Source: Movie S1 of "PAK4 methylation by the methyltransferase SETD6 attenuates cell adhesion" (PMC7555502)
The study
The authors ask whether methylation of the kinase PAK4 at lysine 473 by the methyltransferase SETD6 affects adhesion and movement of human breast adenocarcinoma cells (MDA-MB-231). They compare cells stably expressing empty plasmid, Flag-PAK4 wild-type, or Flag-PAK4 K473R, which SETD6 cannot methylate at that site.

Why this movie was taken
It belongs to the single-cell migration assay. Sparsely plated cells were serum starved overnight, then given complete medium with Hoechst (a DNA stain) and imaged on an automated microscope (20x) every 5 min for 4 h; 49 frames fit this. The view is a single grey brightfield panel; no Hoechst channel is visible. The coloured line is apparently the TrackMate (Fiji) track of one cell, drawn in full on every frame; its blue-to-red colour code is not explained, but probably follows time. No clock, scale bar or label is shown. Which of the three cell lines this is cannot be confirmed; by file order it may be empty plasmid.

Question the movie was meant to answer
How does an individual cell move and change shape over 4 h?

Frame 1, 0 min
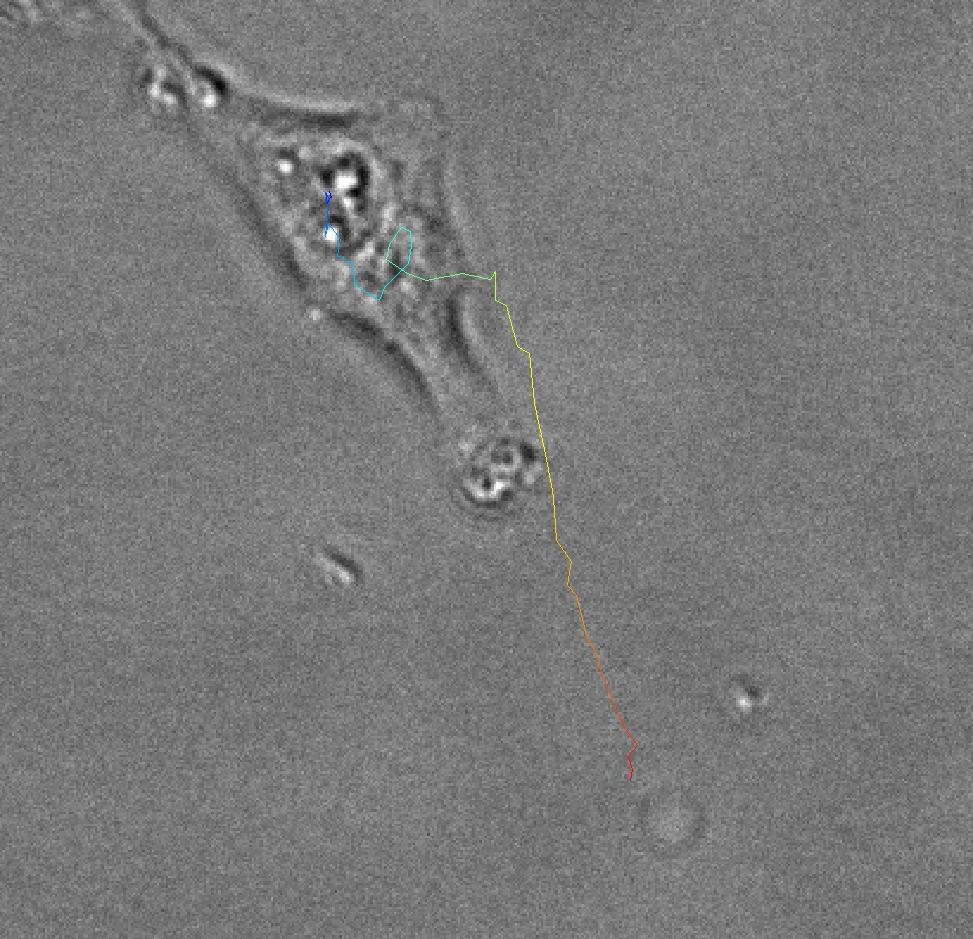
A single MDA-MB-231 breast cancer cell, mesenchymal and without cell-cell junctions here, sits spread and under tension on the substrate. Such cells are known to crawl by pushing out actin-driven protrusions, gripping the substrate through integrin adhesions, pulling the nucleus forward with actomyosin, then releasing the rear. PAK4, a kinase downstream of Cdc42, influences actin through the LIMK-cofilin pathway and affects adhesion turnover; the study asks whether SETD6 methylation of its lysine 473 alters adhesion and movement. This cell may carry only empty plasmid. Serum has just returned after overnight starvation, so growth factors should be stimulating Rho-family GTPases.

The cell is already elongated but not clearly committed to a direction. Its inward-curving edges, strung between a few anchored corners, suggest contractile cortex pulling against discrete adhesions. A thin process stretches away behind the thick, granular nuclear region, and a broader arm extends the opposite way to a rounded, granular body. That body could be a blebbing tip or a cell fragment or debris lying against it; one frame cannot decide. The track's end over the nuclear region probably marks the start, and its far end lies beyond the broader arm, making the thin process the likely future rear.

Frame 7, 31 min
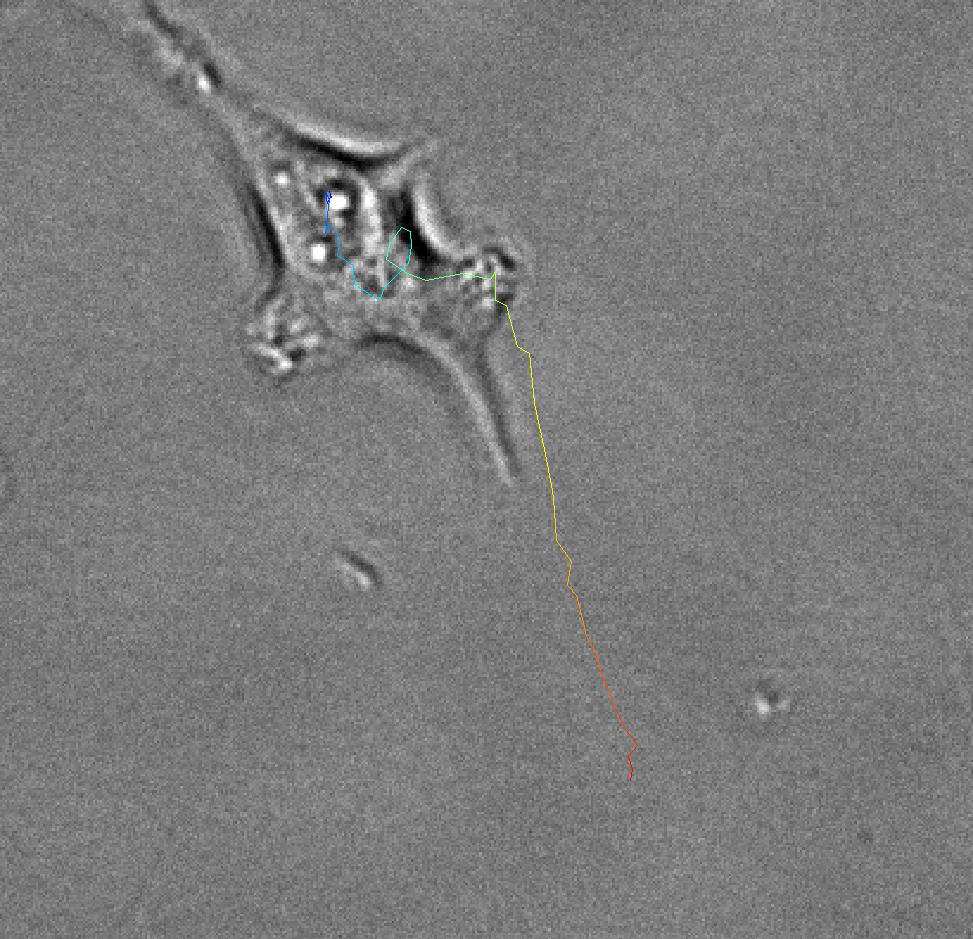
The cell is redistributing its protrusive activity among competing sites, and its nucleus has barely moved toward the future path. A ruffling or blebbing lobe erupted within 5 min from the flank beside the nucleus and kept reshaping. Meanwhile the original arm's tip crept forward until about 15-20 min, lost its granular cap, then stalled and pulled back slightly as the arm thinned into a bare spike. A second lobe appeared on the opposite flank at 20 min and grew. This argues that the granular body in the first note was an active part of the cell, not debris.

Rac- and Cdc42-driven actin assembly probably shifts between these sites, which compete for shared actin and regulators; local cortical weakening and blebbing could look similar. The cell edges between them now curve in more deeply and one corner has shrunk to a point, suggesting actomyosin contraction against the remaining adhesions. The long rear process remains extended, probably still anchored, which may help hold the nucleus back.

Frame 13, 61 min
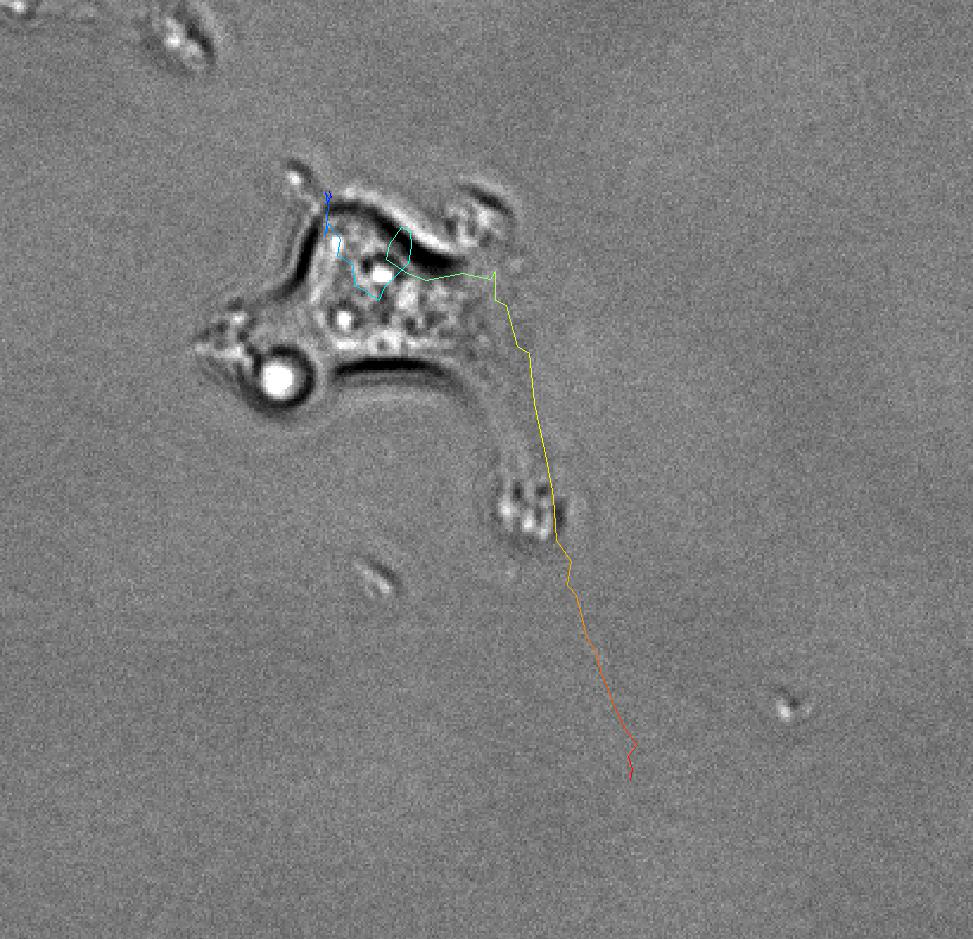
The cell has let go of its long rear process and its nucleus is now moving. The process still spanned the gap at 51 min but was a short, bulb-tipped stub by 56, so a taut tail probably recoiled as its adhesions failed; breakage is possible, since granular material remains beyond it, though a neighbour's protrusion could also explain that. The nuclear region was already creeping toward the future path from about 46 min, well beyond the slow drift of the whole view, and quickened gradually without leaping at release, so the tail was a restraint rather than a complete block.

The stalled spike has also revived: it shortened until about 41 min, then grew a small tip lobe and became a broad arm with a granular, ruffling or blebbing end. This fits renewed actin assembly there, but one front does not yet dominate: the flank that sprouted the first lobe keeps it, while the opposite flank's lobe faded by about 51-56 min, then a new one protruded there by 61. The refractile sphere drifted in from outside, perhaps a dead-cell fragment, and now touches the cell beside the first lobe.

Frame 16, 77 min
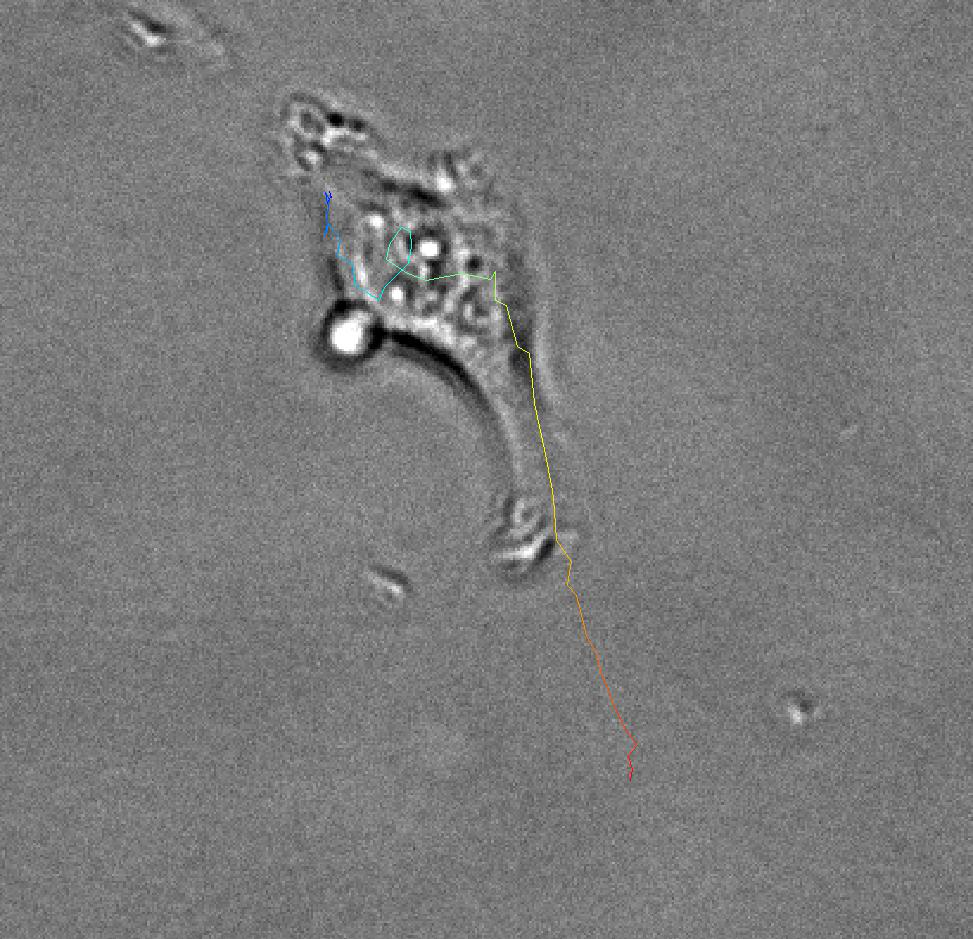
The cell drops one of its competing protrusions and realigns along a single long axis, but both ends of that axis are active, so it is still not committed to a direction. The flank carrying the refractile sphere lost its granular lobe by 71 min, then pulled in sharply by 77. The sphere travelled in with it, so it is probably stuck to the cell surface.

The corner that released the tail, by contrast, began ruffling or blebbing by 71 min and now bears a large lobe. The supposed rear can therefore still become a front. Rac-driven actin assembly probably restarted there as contraction collapsed the flank, though pressure-driven blebs could contribute.

The granules around the nucleus kept advancing until 66 min, then swung away from the collapsed flank and back toward the old rear, giving up more than half of the ground gained since 46 min. The pull from the forward arm is therefore not yet holding the nucleus. That arm still crept ahead, its tip ruffling and a thin sheet spreading along its outer side, perhaps gaining adhesions for later traction.

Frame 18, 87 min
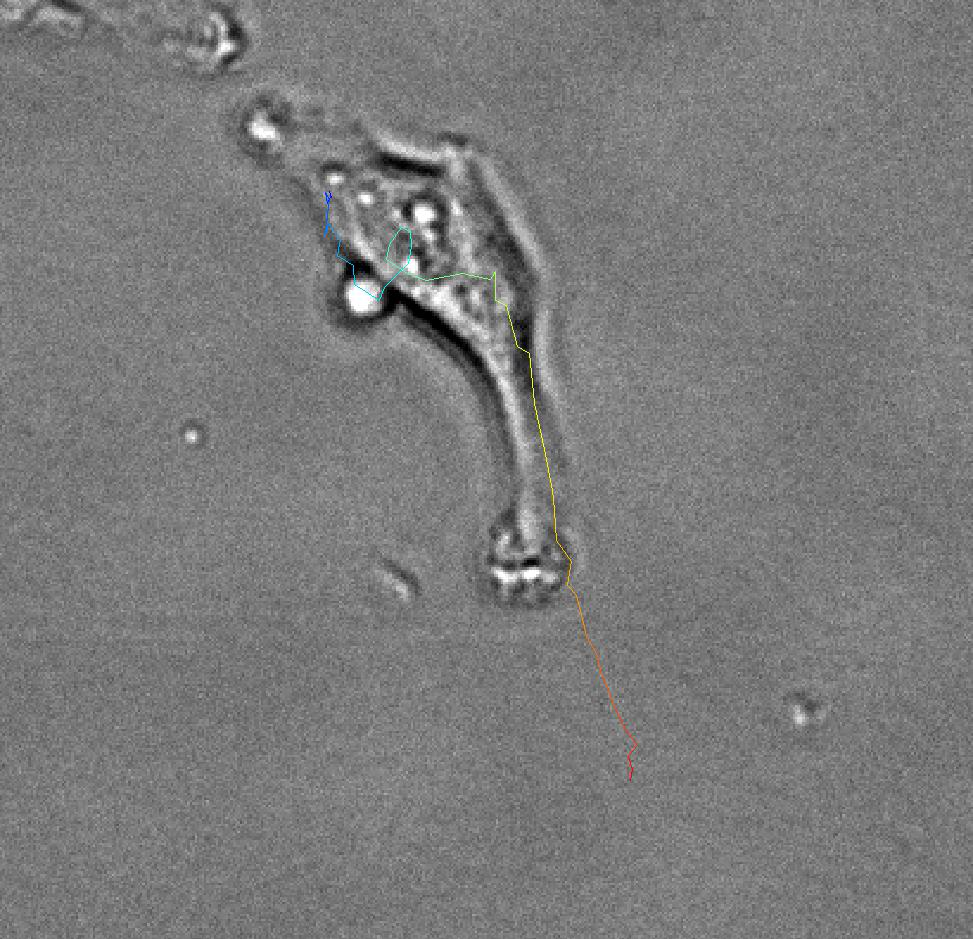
The cell is being stretched between two opposing ends, and its nuclear region is losing ground: the granules there have moved farther back toward the old rear. The track's small loop may record this reversal.

At the old rear, the ruffling or blebbing lobe pushed outward by 82 min, then by 87 had condensed into a compact knob on a tapering, thin-edged extension. Actin assembly has probably weakened there while the tip still grips, though the knob could be a rounded bleb. The forward arm meanwhile narrowed as its tip crept ahead and broadened into a compact ruffling lobe, so this end is now the more active front.

Between them, the flank beside the nucleus lost its ruffles and drew into a smooth edge meeting at a sharp corner, and the sphere's flank pulled farther in, as expected if actomyosin tension suppresses side protrusions. A granular protrusion, probably a neighbour's, is approaching the old rear, favouring a neighbour over tail breakage as the source of the earlier material there.

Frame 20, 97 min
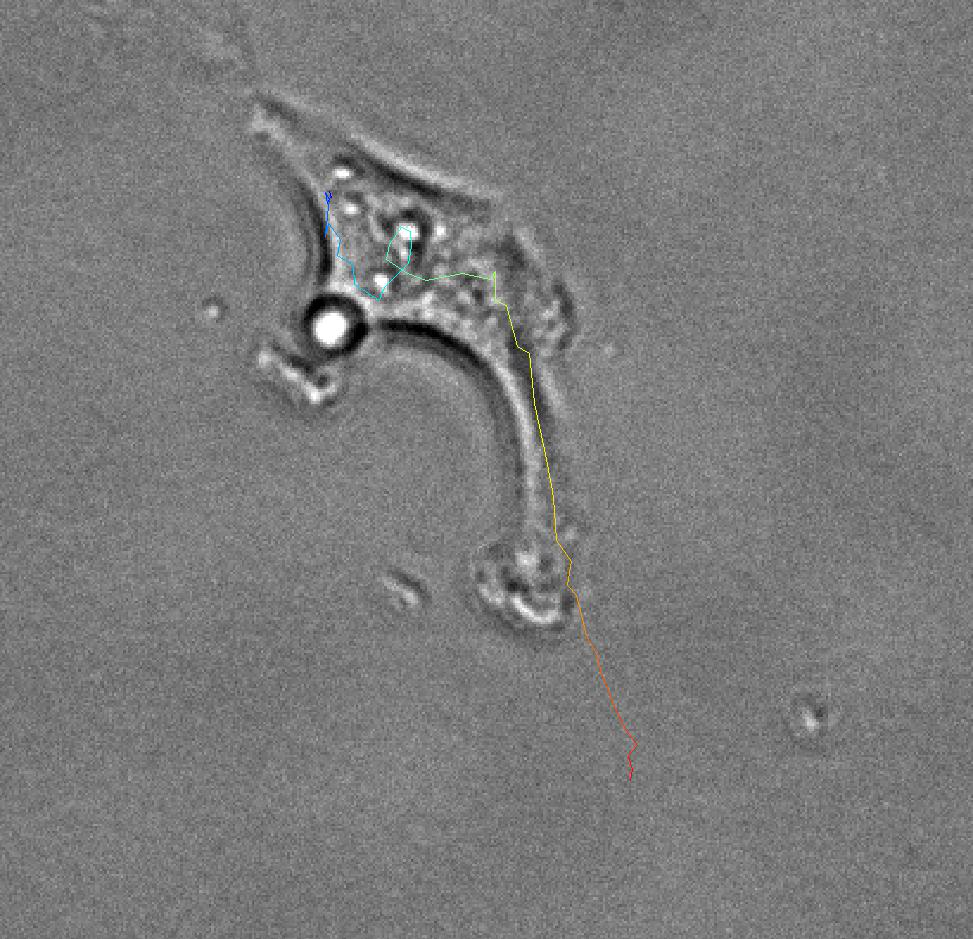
The cell returns to a multipolar state: new side protrusions appear while the forward arm keeps advancing, so the tension along its axis suppressed them only briefly, contrary to what I suggested at 87 min. Between 92 and 97 min, a granular lobe emerged on the flank toward the future path, and another appeared just beyond the sphere. The sphere hides any link to that second lobe, so drifting debris remains possible. But the sphere moved outward and the cell edges now curve in on either side of it, as if a renewed protrusion had carried it and gripped the substrate.

The sharp corner beside the nucleus vanished into one smooth edge, probably because its adhesion released under contraction. The old rear's knob also flattened into a narrow, pointed corner, a quiet anchor rather than a front, while the neighbour's apparent protrusion withdrew.

The forward tip widened into a curved ruffling fan and crept slightly ahead, consistent with continuing actin assembly. Granules around the nucleus shifted modestly toward the sphere's flank, not along the arm, so this front still lacks enough traction to draw the nucleus forward.

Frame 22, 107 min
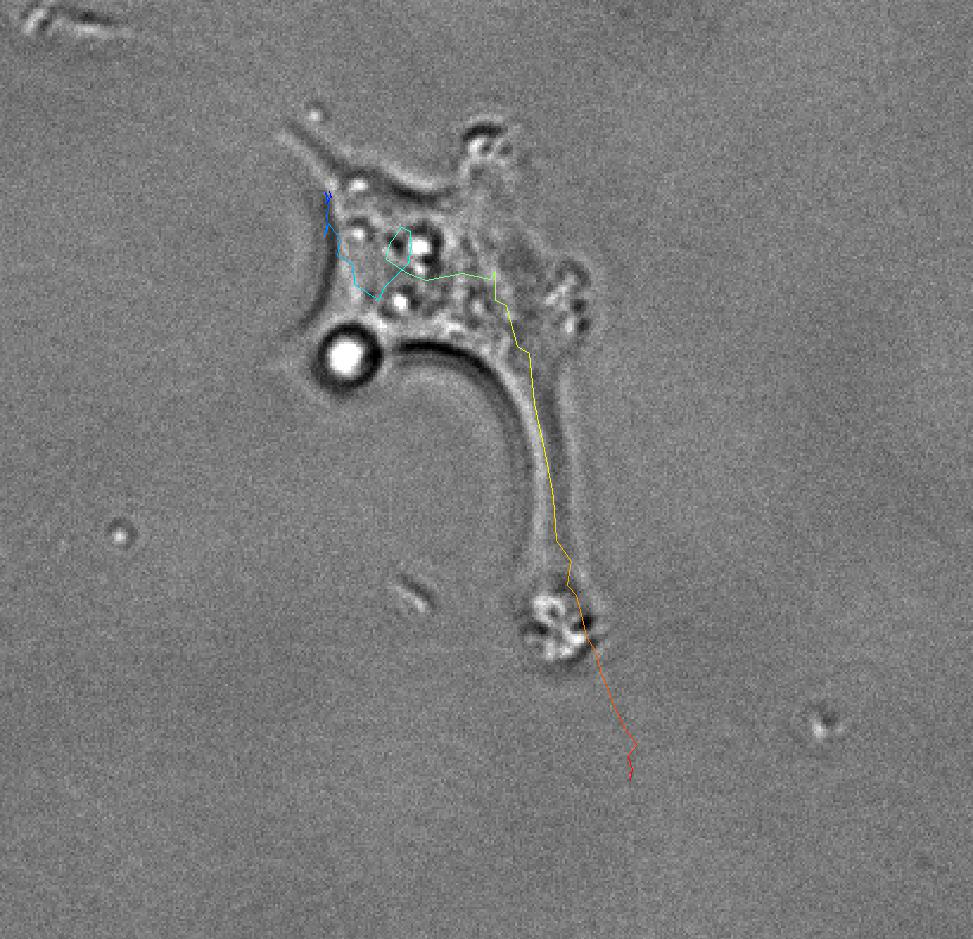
The cell is pulling in its old rear while its nuclear region begins to edge toward the forward arm. The rear corner shortened and thinned, mostly between 102 and 107 min, as though actomyosin tension were outpacing its remaining adhesions. The granules around the nucleus moved the same way, only slightly more than a small shift of the whole view, so traction on the nucleus is still weak.

The forward tip advanced farther: its fan folded into a compact lobe by 102 min, then ruffled again, suggesting actin assembly persists as the tip changes shape.

Polarity is still unsettled. A granular lobe burst from the flank beside the nucleus between 102 and 107 min, near the corner lost earlier, and the neighbouring lobe condensed, then spread again. Local Rac-driven ruffling or cortical blebbing could produce either.

The lobe beyond the sphere faded to a faint outline by 102 min, then vanished. A failed protrusion fits, though drifting debris is not excluded, because the sphere did not fall back into the cell as the lobe went: it shifted along its flank toward the front, about twice as far as the granules, and still sits at a drawn-out corner.

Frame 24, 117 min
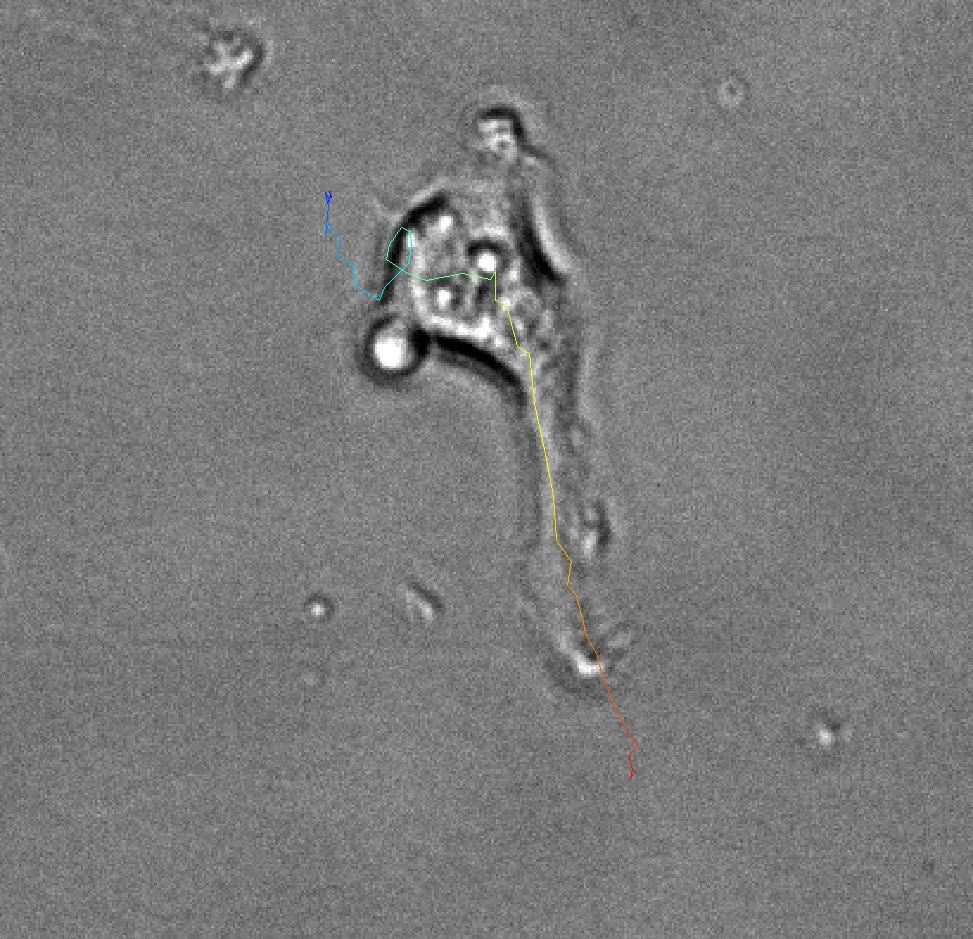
The cell has lost its old rear anchorage, and its nuclear region has sprung away from it. The rear corner thinned further by 112 min, then collapsed by 117, leaving only a faint strand, probably a retraction fibre. Most of the movement came in that last 5 min, and the sphere followed, as expected if rear adhesions failed and stored tension plus actomyosin contraction drew the body in. The body now looks rounder and more refractile, so it has probably thickened as it lost spread area.

The granules around the nucleus moved mostly sideways, not along the arm, matching a sideways stretch of the track. The body is probably settling between two remaining anchors, the forward arm and the opposite lobe.

Between those anchors, the granular lobe beside the nucleus flattened into a thin sheet by 112 min, then that flank pulled in to a taut, curved edge. The forward tip kept advancing and fanned out, with new ruffles along the arm, while the opposite lobe shrank to a knob, so polarity increasingly favours the arm.

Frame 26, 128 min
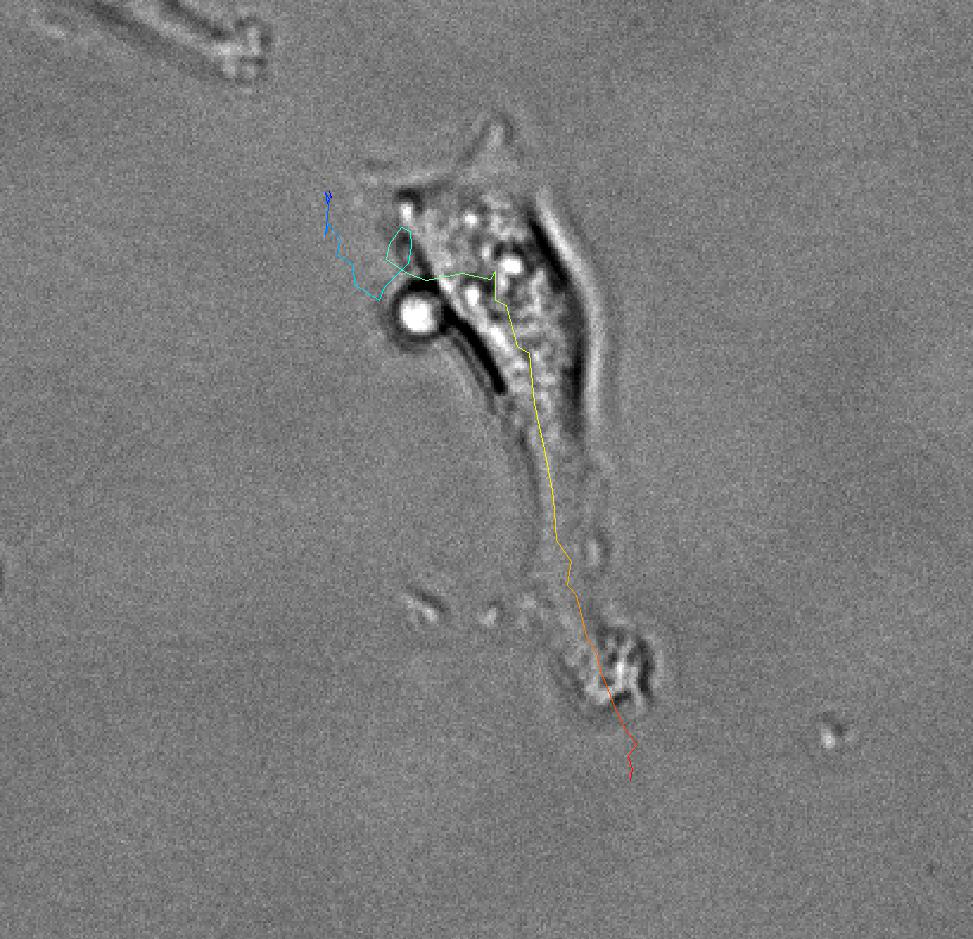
The cell is committing to a single front: its rounded body is being drawn out into a spindle along the forward arm. The knob opposite the arm lost its thickness and ruffles by 123 min and is now a thin, pointed corner, so this competing front has become a passive rear anchor. The arm's tip meanwhile spread from a compact cap into a broad ruffling lobe and edged ahead, consistent with actin assembly concentrating there.

Granular cytoplasm now fills the arm's base, and both flanks have straightened, mostly between 123 and 128 min. Actomyosin tension between front and rear probably squeezes the body into this shape. Behind the thick part of the body, a flat sheet with an inward-curving edge now spans the rear corners, so the rear is thinning and perhaps spreading again over ground it had just left. The sphere slid backward along its flank in both steps while the granules around the nucleus again moved mainly sideways, toward the arm's axis. Surface and interior are therefore moving separately, and the nucleus is aligning with the arm before clearly advancing along it.

The neighbour's long process is now plain, supporting my reading of the earlier material.

